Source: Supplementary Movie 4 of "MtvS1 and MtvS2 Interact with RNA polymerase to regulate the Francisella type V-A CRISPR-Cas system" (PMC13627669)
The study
The authors examine how the bacterium Francisella novicida U112 controls its own CRISPR-Cas systems, using fluorescently tagged Cas proteins, mutants and live imaging under different growth conditions.

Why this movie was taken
It is one of a set comparing the parental strain and an mtvS1 mutant in densely and sparsely populated regions of a microfluidic plate. This one shows the mutant ("mtvS1 ns": nonsense mutant, three stop codons after amino acid 10) at low cell density. Cas12, a CRISPR nuclease, is tagged with the red protein mCherry2 at its own gene. Fresh BHI medium flows through for 8 h at 37 °C. Images merge phase contrast (cells dark on grey) with the red channel; contrast settings are the same across the set. Three example fields, numbered 1 to 3 in the label, appear to play one after another, with the printed clock running 0 to 480 min. One image every 5 min; field 13 x 13 µm; scale bar 1 µm.

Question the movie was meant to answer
How do the mutant cells and their Cas12-mCherry2 signal behave over time in sparsely populated regions?

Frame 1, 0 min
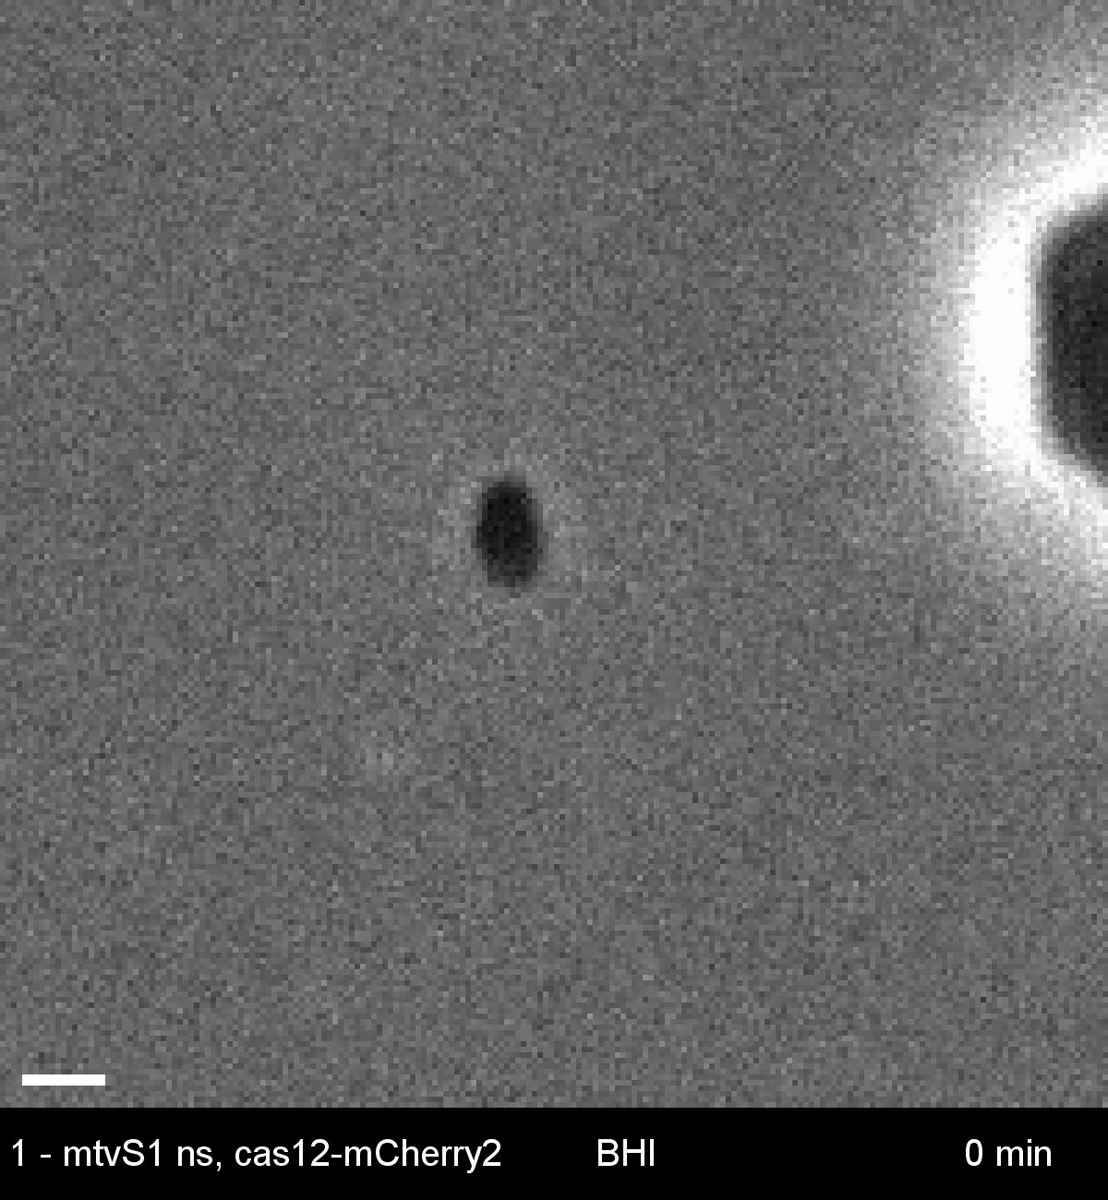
A single *Francisella novicida* cell sits in fresh, flowing BHI with no close neighbours in view. This small Gram-negative bacterium carries CRISPR-Cas systems that store fragments of foreign DNA and transcribe them into guide RNAs. Cas12 binds such a guide and cuts matching DNA next to a short recognition motif, defending the cell against phages and plasmids. Making nucleases has costs, including possible self-targeting, so cells plausibly match Cas levels to need. Because cas12-mCherry2 sits at its own locus, its fluorescence should follow native Cas12 abundance: synthesis minus degradation and dilution by growth, with a delay while mCherry2 matures.

The experiment asks whether losing MtvS1, through early stop codons, changes Cas12 levels when cells are sparse. Flow should replenish nutrients and carry away secreted products, so crowding cues should be weak; any role for MtvS1 in sensing density is only a possibility here.

At the start, the cell is a short, intact ovoid, about 0.8 by 1.3 µm and evenly phase-dark, with no visible constriction, so it is probably not close to dividing. It shows no mCherry2 signal above background, meaning Cas12 is below detection at this contrast, not necessarily absent. One frame cannot show whether it is growing.

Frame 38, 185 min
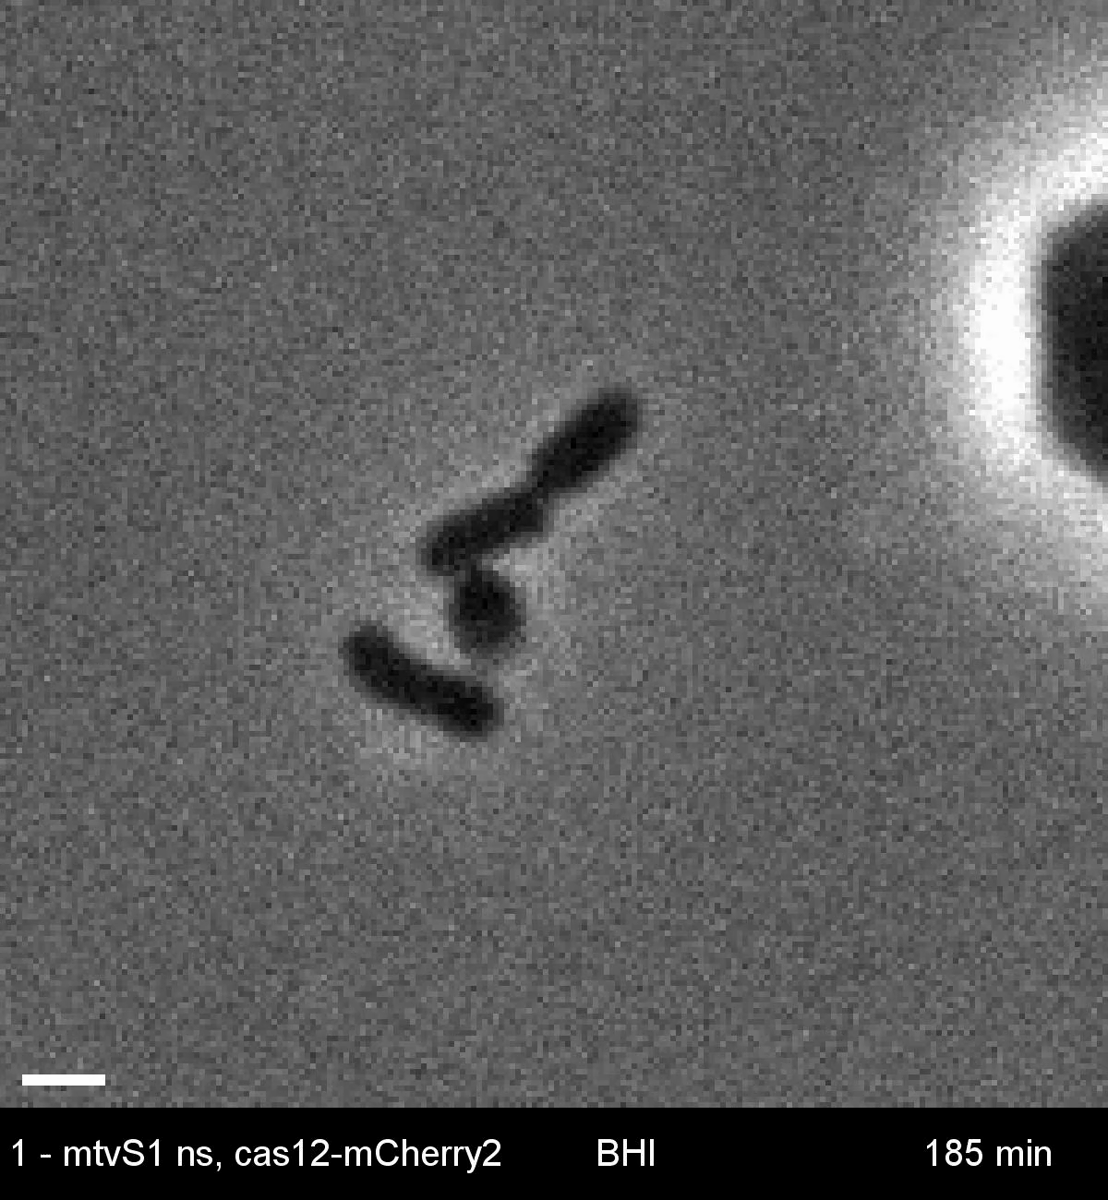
The mutant cell has taken up the fresh medium and is proliferating: two rounds of division turn one cell into four by 155 min. It lengthens first, pinches near its middle by 60 min and is a clear pair by 90 min; the four then stay touching, probably surface-attached. From 155 to 185 min the lowest rod grows from about 1.6 to 2.2 µm, implying a doubling time of roughly an hour, so losing MtvS1 plainly does not block growth here.

The daughter that stays round may be standing on its pole, since a relative went out of focus before appearing as a rod, though slower growth is possible. The founder's short outline may likewise reflect tilt, so it could have been nearer division than I suggested.

No cell shows mCherry2 above background. Three hours should allow maturation, so Cas12 synthesis probably remains too low to outpace growth dilution and any degradation. Without the parental strain, MtvS1's contribution cannot be judged.

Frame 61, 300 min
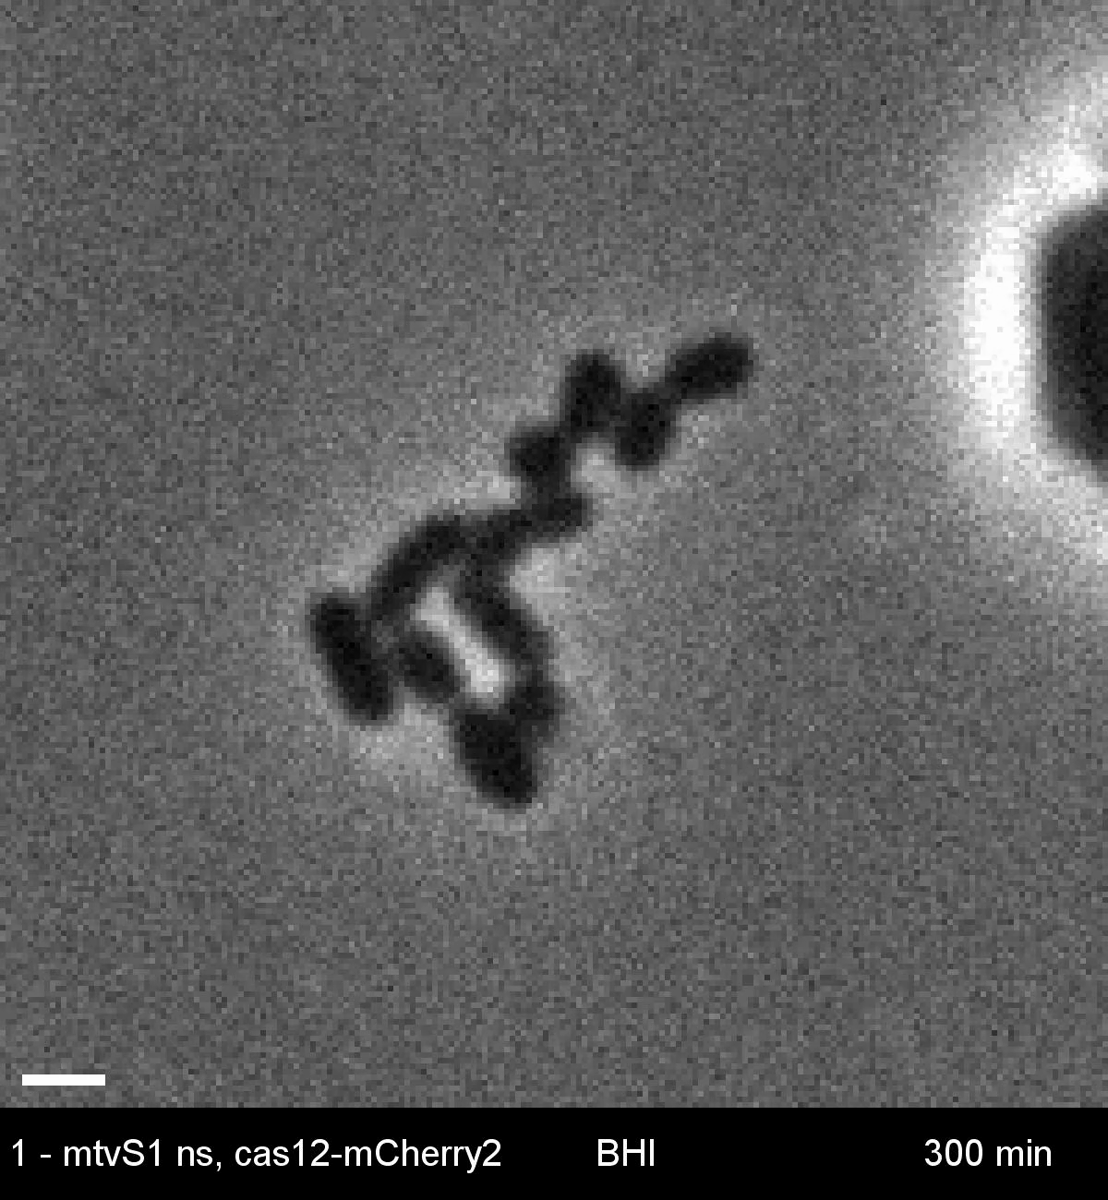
The mutant keeps dividing steadily, growing from four cells to about eleven by 300 min, a microcolony whose members still touch. The middle and lowest rods pinch by 205 min and the uppermost by 225 min; both daughters of the uppermost rod have pinched again by 300 min, about 75 min later, while one daughter of the lowest rod is still undivided. The cycle is therefore nearer 75 to 95 min than the hour I inferred from one rod's elongation. Daughters swing into a zigzag while staying in contact near their poles, probably because growth pushes against lingering attachments between siblings or to the surface.

The round cell lengthens from 225 min, its far end faint and blurred until a sharp, round daughter stands there at 265 min. This favours a tilted cell settling flat as it divides, though its division is late.

mCherry2 stays at background; the bright gap inside the cluster is a phase halo. Touching a few siblings under flow evidently does not raise Cas12 to visible levels in this mutant.

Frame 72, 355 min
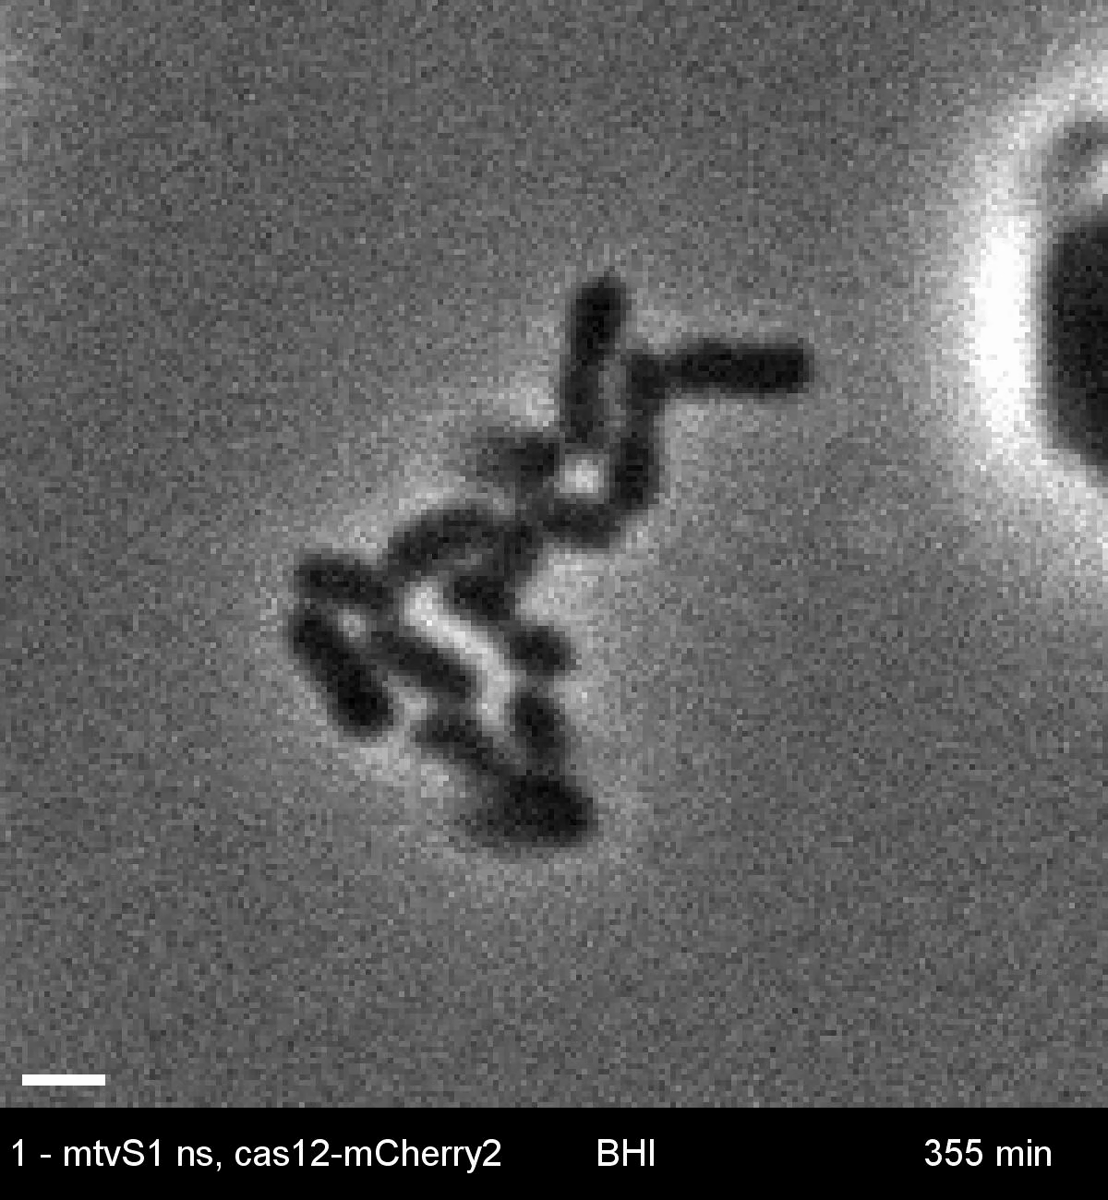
The mutant microcolony keeps growing and dividing, from about eleven cells to roughly fifteen or sixteen, without visible Cas12-mCherry2. The long rod on the left arm divides by about 320 min and its daughters hinge apart at the new poles. The lowest rod follows by about 345 min, and the rod beside the central gap is split by 355 min. The upper end of the chain mostly elongates: its upright rod goes from about 1.1 to 2 µm and now narrows near the middle, so another division is probably close. Individual cells are thus out of step, as expected when small differences in size and timing build up over generations.

Touching poles act like hinges. One rod elongates until its free pole meets a lower neighbour, closing a small ring. Blurred ends on the round cell's lineage and at the base suggest some cells are tilting off the surface.

Continued growth shows that the absent signal is not due to stalled cells; Cas12 output probably stays too low to accumulate against dilution, even with more neighbours.

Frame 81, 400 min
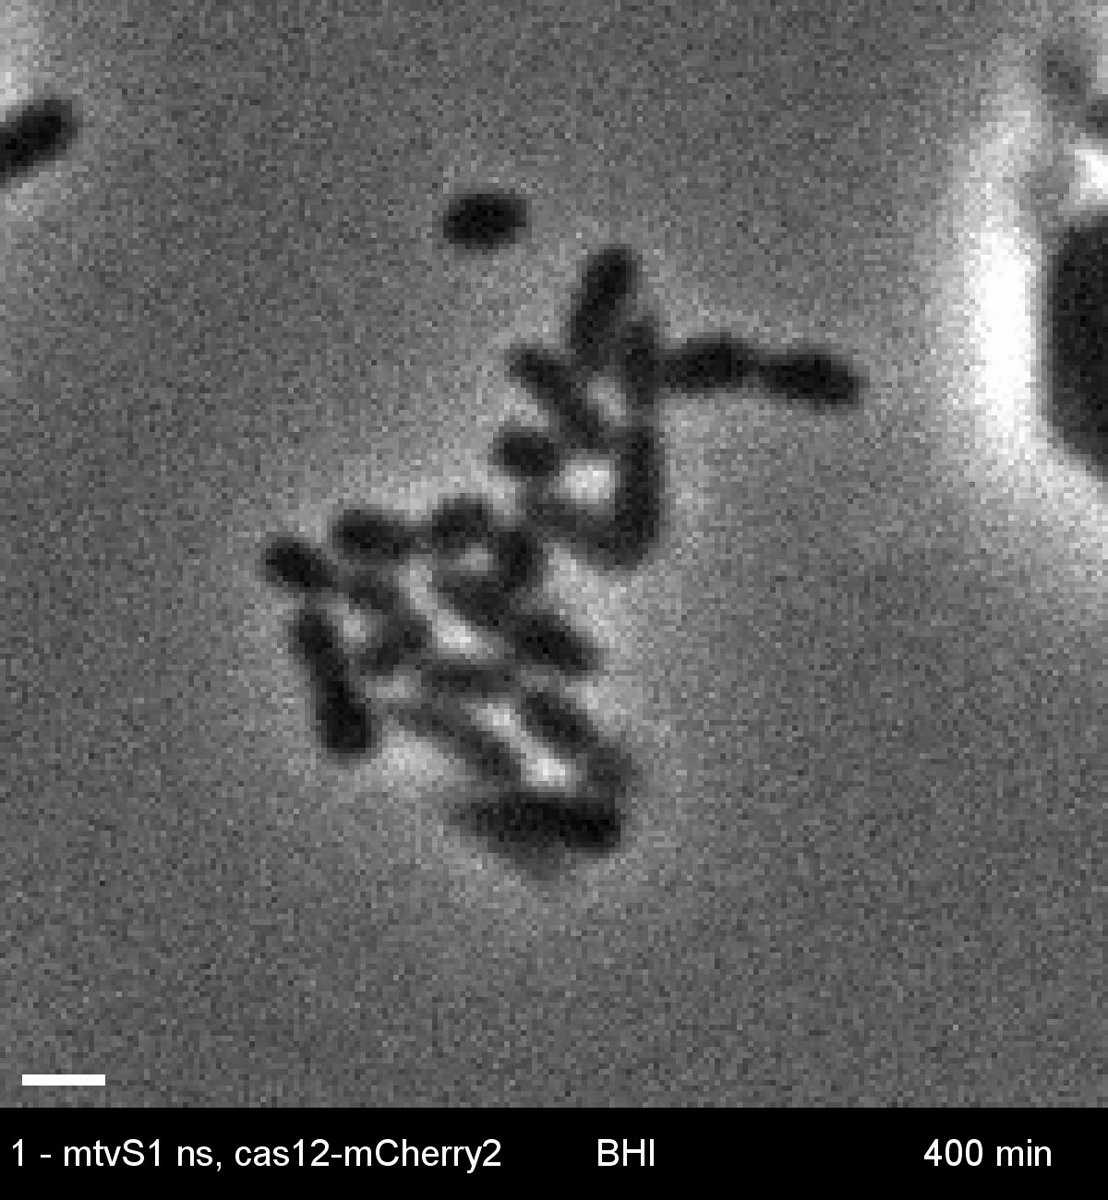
The mutant microcolony keeps dividing, rising from about 15 or 16 cells to a little over 20 in 45 minutes, but it is starting to grow more slowly: its footprint expands by only about a quarter, after growing by half over the previous 55 min. Cells may simply be dividing at shorter lengths, although tilting and overlap could also hide some growth. The upright rod I expected to divide does so by 370 min, and its lower daughter swings outward at the new pole. The outermost rod of the upper chain splits over the same period, a rod in the lower left by about 380 min, and the arched rod by 390 min. Each separation adds another hinge, so the chain folds into a lattice with small gaps rather than a packed sheet.

The blurred partner of the round cell disappears between 380 and 385 min, just as a short cell appears a few micrometres away. It may have detached and resettled, but the newcomer could have arrived with the flow, as another cell entering at the edge by 360 min probably did.

Neither the siblings nor the newcomers show mCherry2 above background, so Cas12 remains below detection despite more contacts.

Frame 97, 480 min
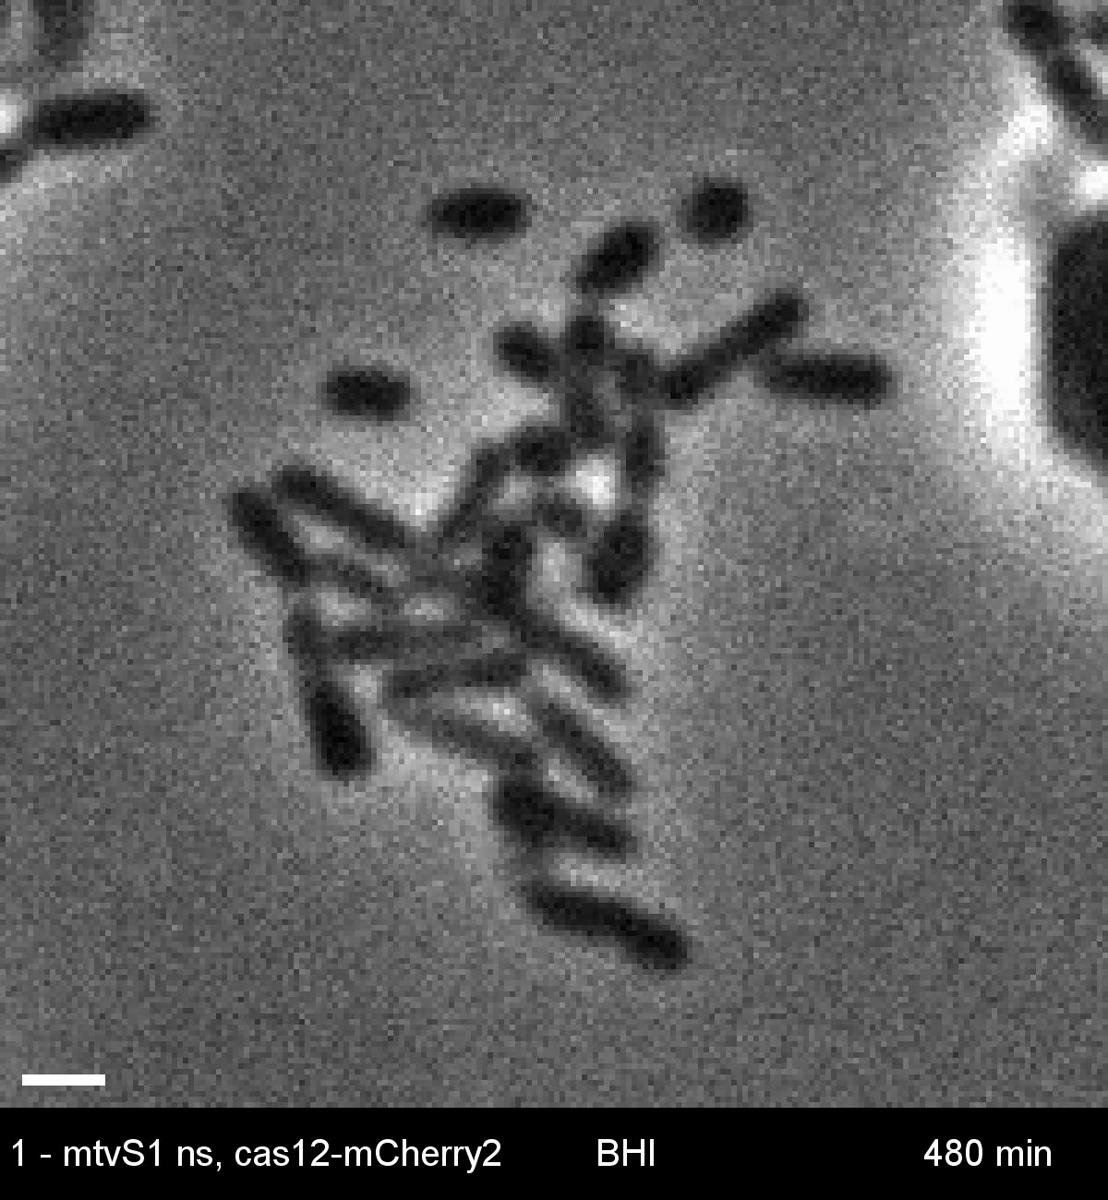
The mutant colony ends its eight hours growing much more slowly. Over these 80 minutes it rises from just over 20 to roughly 28 cells, and its footprint expands by only about a quarter, where the earlier rate would have nearly doubled it. Growth is uneven: several rods in the left arm extend from about 1 to 1.8 µm, while the outermost rod there gains little. Overlap could hide some growth, but the isolated short cell lies clear of neighbours and lengthens only from about 1.1 to 1.3 µm, so the slowdown is real and not just crowding inside the colony. Falling nutrient or oxygen supply in the chamber, or light stress, could each cause it. The rod bordering the ring divides by 440 min and its upper-left neighbour by 455 min.

The blurred cell at the base swings out into a sharp 2 µm rod by 440 min, supporting my earlier reading of cells tilted off the surface. One isolated cell appears above the left arm by 425 min and another near the top by 480 min, either shed nearby or delivered by flow.

Cas12-mCherry2 stays below detection in clustered and isolated cells alike, even as slower growth should dilute it less. MtvS1's contribution still needs the parental comparison.

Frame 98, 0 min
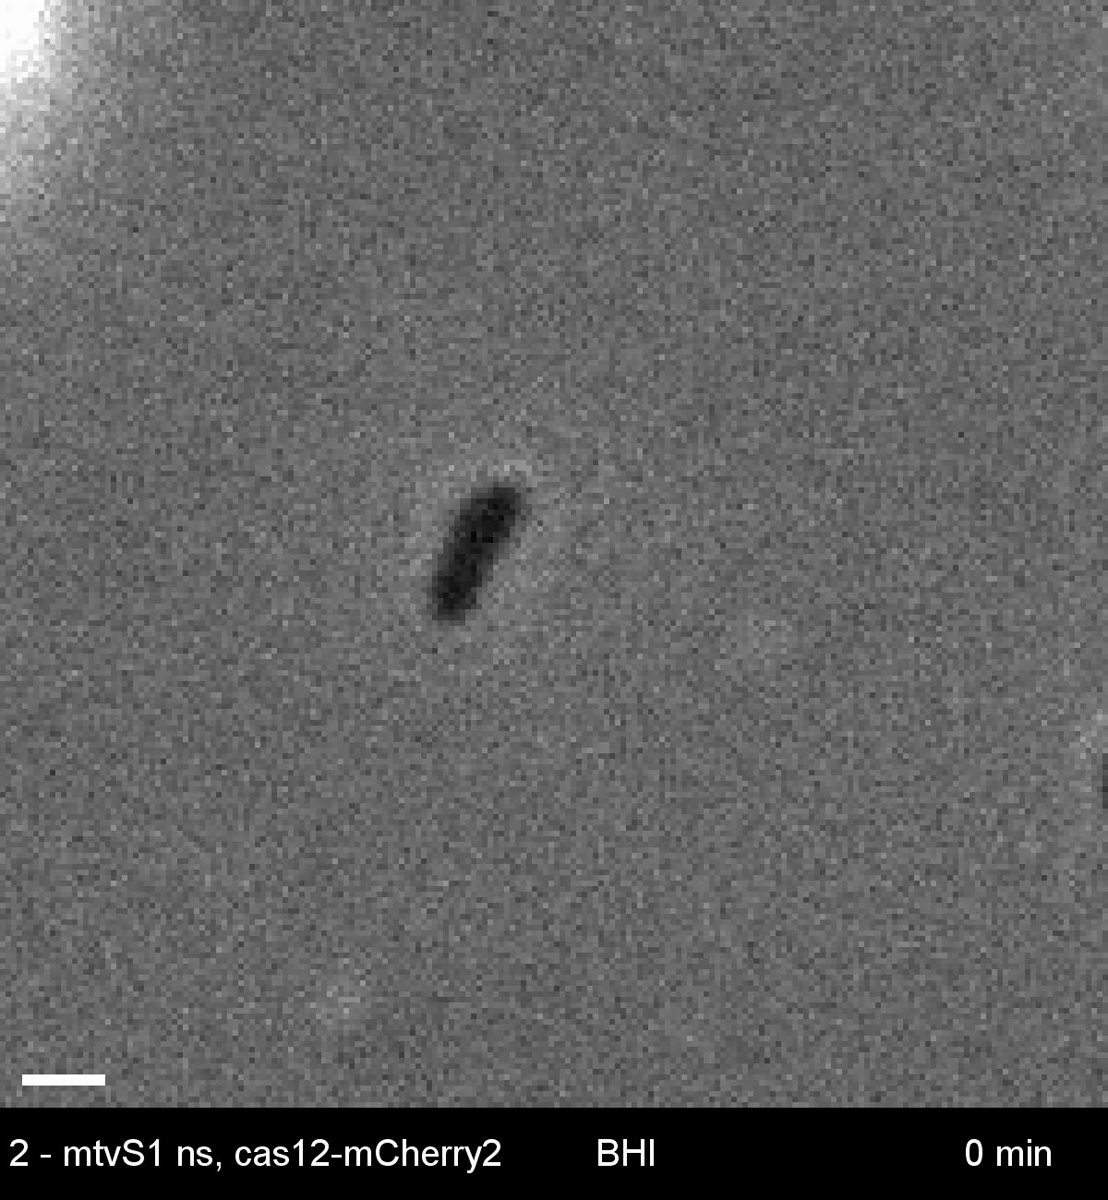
The movie restarts with a second, independent mutant founder at 0 min, so the drop from roughly 28 cells to one is a change of field, not death or dispersal. This cell offers a replicate of the question: does a lone mtvS1 mutant in fresh, flowing BHI keep Cas12 low as it founds a colony?

It is a sharply focused rod about 1.7 µm long and 0.5 to 0.6 µm wide, probably lying flat, and longer than the first founder looked. It is close to the length at which several rods in the first colony divided, and it bends faintly near its middle. It may therefore be well into its cycle and divide sooner, though no clear constriction is visible.

mCherry2 is at background, so Cas12 again starts below detection; the bright corner is probably a phase halo from something outside the field. A dark edge at the field's margin may be a neighbouring cell several micrometres away, so local density is low but perhaps not zero.

